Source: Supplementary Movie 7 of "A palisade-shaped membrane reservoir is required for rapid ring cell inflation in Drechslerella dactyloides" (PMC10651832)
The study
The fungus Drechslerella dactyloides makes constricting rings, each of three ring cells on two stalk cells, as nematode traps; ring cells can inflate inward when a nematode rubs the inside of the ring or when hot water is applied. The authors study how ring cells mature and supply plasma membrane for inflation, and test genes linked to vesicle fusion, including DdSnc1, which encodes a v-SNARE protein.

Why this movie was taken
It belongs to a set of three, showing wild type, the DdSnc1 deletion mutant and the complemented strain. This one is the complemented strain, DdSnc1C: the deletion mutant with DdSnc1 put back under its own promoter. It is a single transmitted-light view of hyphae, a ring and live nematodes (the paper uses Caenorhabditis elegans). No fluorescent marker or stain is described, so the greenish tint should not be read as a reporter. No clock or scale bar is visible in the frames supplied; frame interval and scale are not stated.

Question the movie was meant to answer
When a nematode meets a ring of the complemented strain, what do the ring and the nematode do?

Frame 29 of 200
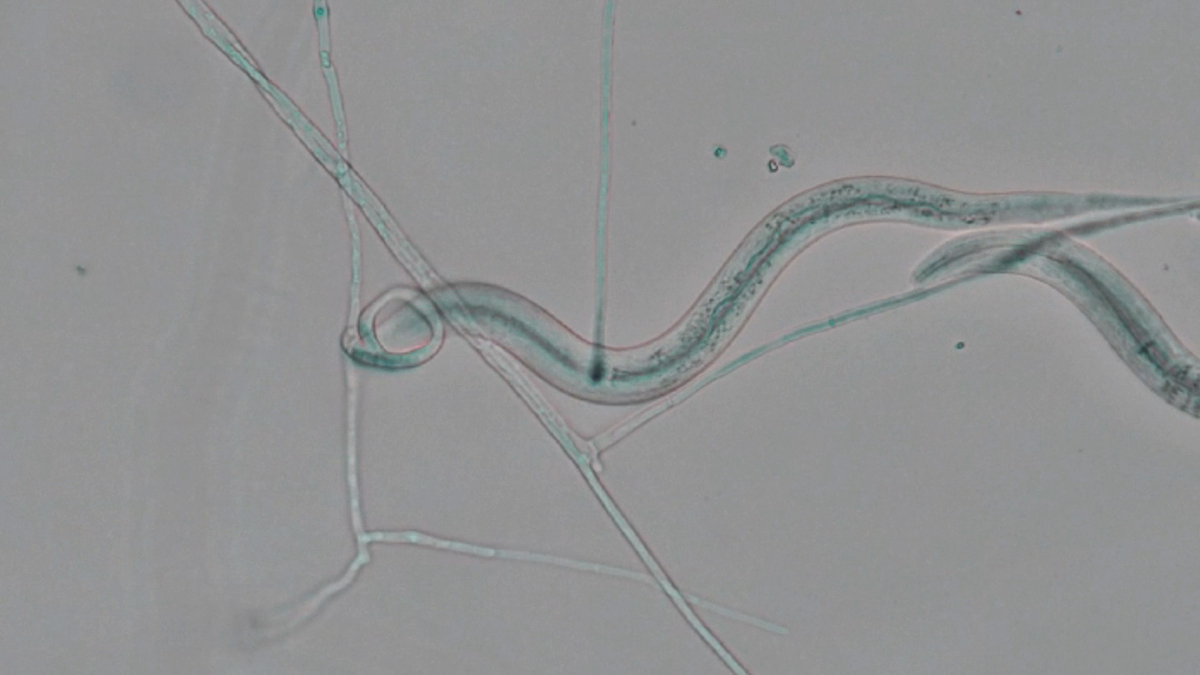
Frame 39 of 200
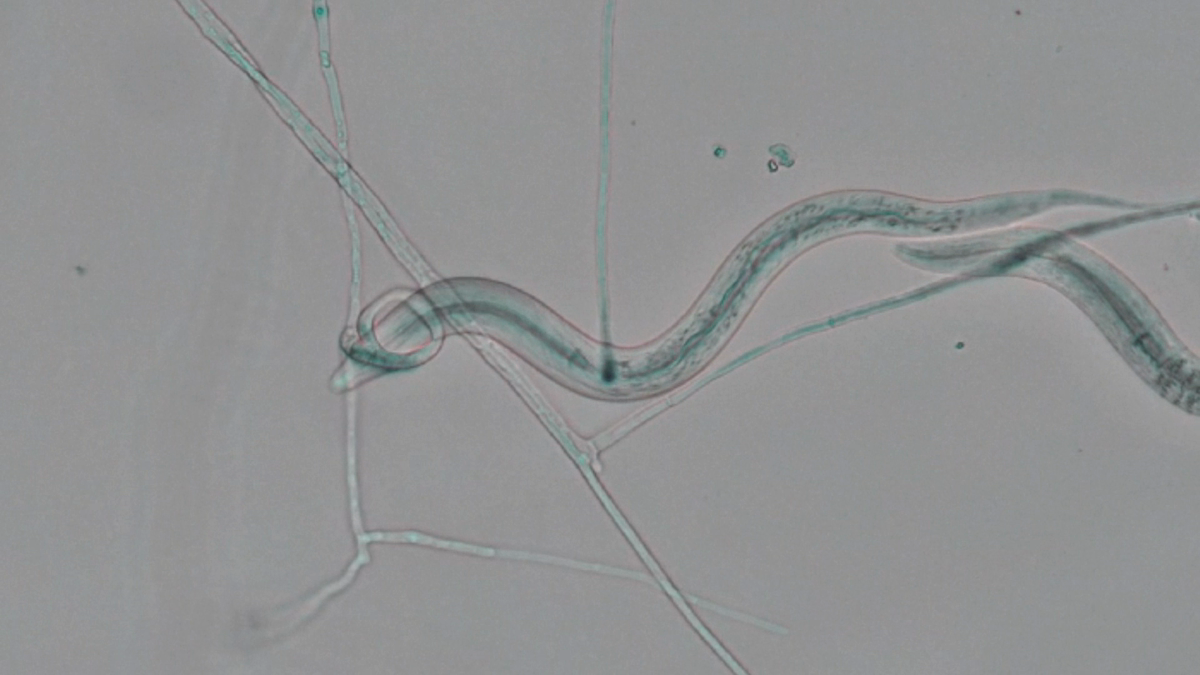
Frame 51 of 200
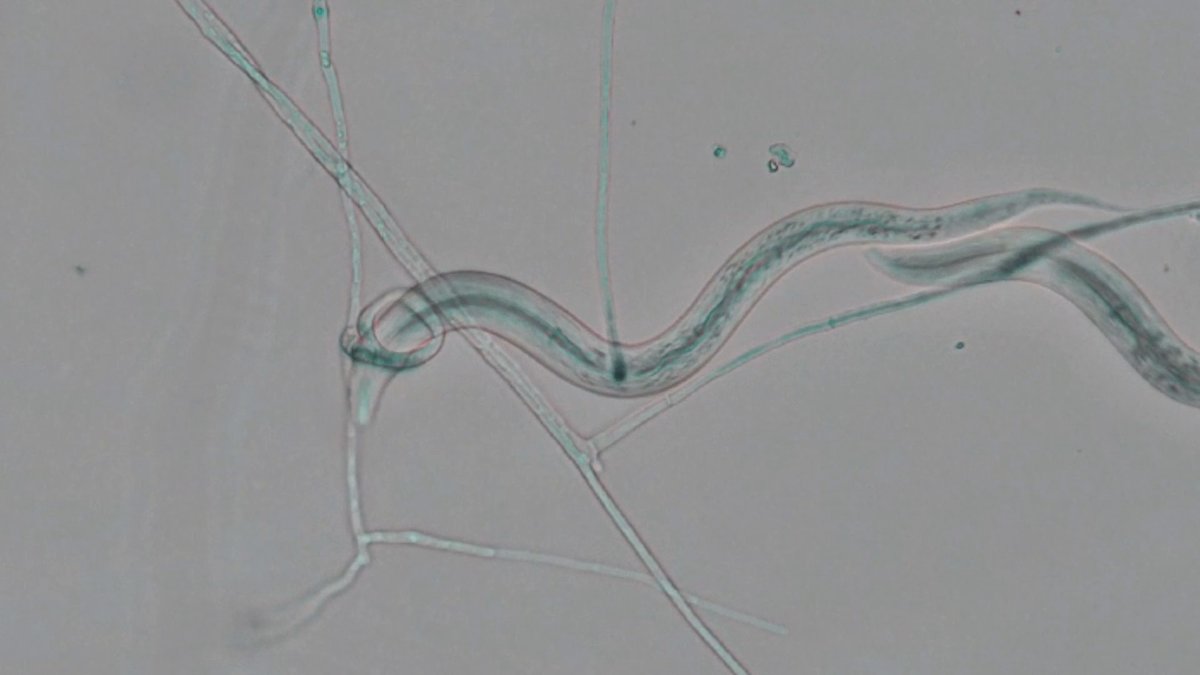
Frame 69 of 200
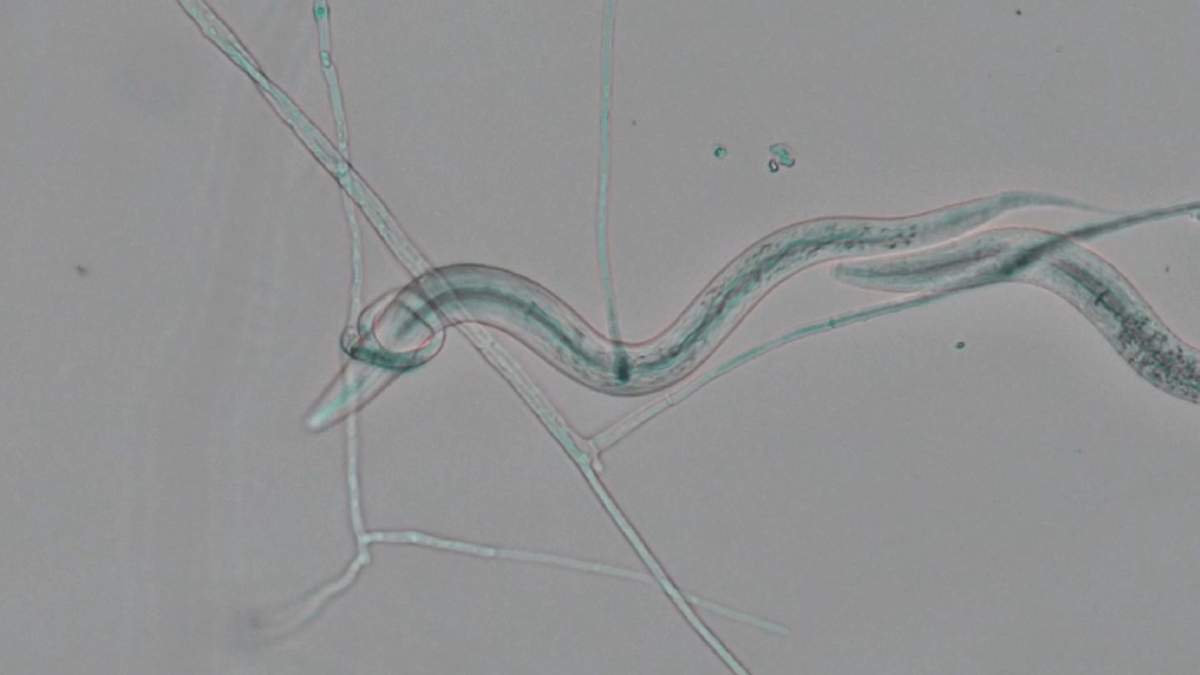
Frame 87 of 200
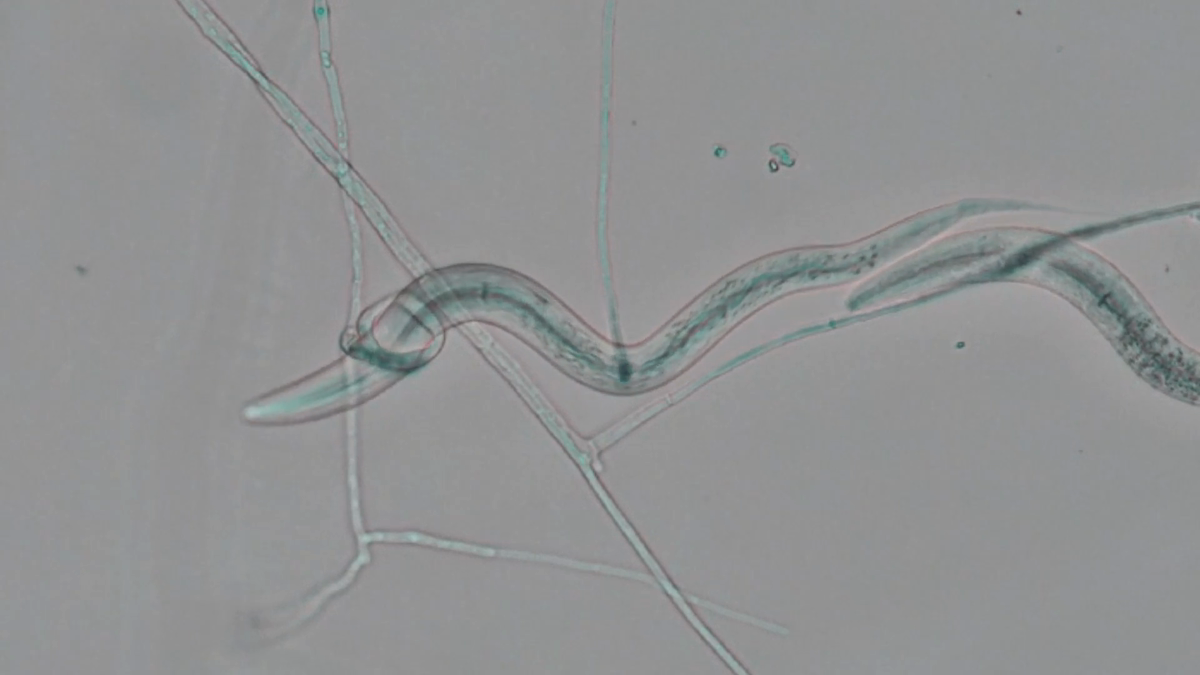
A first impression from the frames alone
The ring tolerates a moving nematode in its lumen for about 100 frames before firing. The frames show the head in or over the lumen by 29 and beyond the ring by 39. Much of the anterior body then slides and turns in the ring, yet the ring cells stay slender until after 131. Published accounts describe very fast closure once a ring is triggered, so the wait here probably precedes the trigger rather than being slow swelling. The first swelling comes when a dark mark, probably the pharyngeal grinder, reaches the lumen and the body there roughly fills it. By inference, the ring may need a pressure or girth threshold, or accumulated stimulation, rather than simple contact. My earlier notes record a similar wait in the wild-type companion, so incomplete rescue is not required to explain it.

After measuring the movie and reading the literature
Fungal ring waits before closing on a worm
In all four captures in three movies, a nematode stayed threaded through a fungal snare for more than 100 video frames (probably a few seconds or more) before the ring cells swelled; why the ring waits was not tested.

The cause of the wait was not tested: these movies have no force reading, reliable clock, 3D view or known ring age. What they show is the wait.

In the complemented strain a nematode's head overlaps the ring lumen at frame 29, emerges by 34-37 and keeps advancing. Ring-cell walls shift by a pixel or two; then the lower and right cells swell abruptly at 135-137 and the upper-left cell by about 157. The file is padded with repeats, so these 106 frames hold about 41 distinct images. A rough match of Movie 3 to Fig. 1f suggests about four seconds, which is inference.

A wait of over 100 frames occurs in 4 of 4 captures in three movies: this one, wild-type Movie 5 (109-119), Movie 1's first ring (at least 114) and its second, threaded tail first (about 360-376). An immature ring and a mutant ring are traversed without firing. Incomplete rescue is therefore not needed.

The worm probably touches the ring early. The basal knob, steady within 0.2 pixel before arrival, moves 1.7 pixels by frame 36 and 2.45 by 54. However, it returns to 0.65 by 134, no more than the control hyphae, so the measured displacement does not rise towards firing.

The reader suggested a pressure or girth threshold, or accumulated stimulation. Two captures suit girth: the bulb-like mark reaches the lumen just before firing here, and Movie 1's second ring fires after the body comes to span most of it. One speaks against it: Movie 1's first ring holds a body about 65, 68 and 62 pixels wide at frames 1, 51 and 111, and fires at 115-121 with no gain. Exit girth here is also flat for about 20 frames before firing. Movie 5 was not measured. The second ring's much longer wait excludes a fixed delay from entry. Firm or sustained rubbing plus a lag fits best, at about 60%.

The source paper names rubbing as the trigger and gives 0.1-1 s for inflation; its stills show threaded, uninflated rings without times, and Supplementary Fig. 1 gives end-point percentages only. The nearest paper I opened, PMC3924618, puts contact-activated signalling before constriction without a duration. A likely source for a stated lag, PMC4875469, was not available, and older work that I recall may already report it. What is left is rough timing in four captures: real, probably ordinary ring behaviour.

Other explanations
1. Girth or local force threshold as the bulb or widest body enters (about 25%). For, 2 of 4 captures: bulb arrival at 125-134 in the main movie, filling of Movie 1 ring 2. Against, 1 of 4: Movie 1 ring 1. Not measured in Movie 5. Projected width cannot exclude local pressure.
2. No real contact until just before firing (about 8%). Against: displacement of ring from 29-36 and body spanning Movie 1 ring 1 from frame 1. For: 2D view only; knob displacement back to control size by 120-134.
3. Incomplete rescue or ring age (about 5%). Against: WT waits as long. Ring age unknown; Supplementary Fig. 1b shows that responsiveness to nematodes rises with time after induction.
4. Display artefact (about 2%): repeated frames inflate the count but about 41 distinct images remain.

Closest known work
PMC3924618, opened by keyword, is the nearest opened: contact with the inner surface activates G-protein, cAMP, IP3 and Ca2+ signalling, then rapid (0.1 s) constriction. Same: a step between contact and swelling. Differs: no duration, and a different species. Left as new: rough frame counts for four captures.
PMC9769606, opened by keyword: same species, rings inflate 'within seconds' when a nematode enters; no pre-trigger wait in the passages returned.
PMC10607529, opened by keyword: calcium uptake knockdown lowers inflation rate; no latency.
PMC10651832: rubbing trigger, 0.1-1 s inflation.
PMC4875469: tried, not in the open collection, so unread.
From memory, unverified: mid-20th-century accounts of a lag of a few seconds and a need for friction. If right, this is already known.

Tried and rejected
Head-tip tracking failed at overlaps; only emerged area used. In a check the lower wall sticks at the search limit, the right inner wall follows worm structures from 77, and the knob window was touched by the body edge; a check replaces the knob values. The debris drift control failed because the worm enters its window. Phase correlation at firing itself jumps and was not used. Six searches found no paper reporting the lag; PMC4875469 could not be opened.

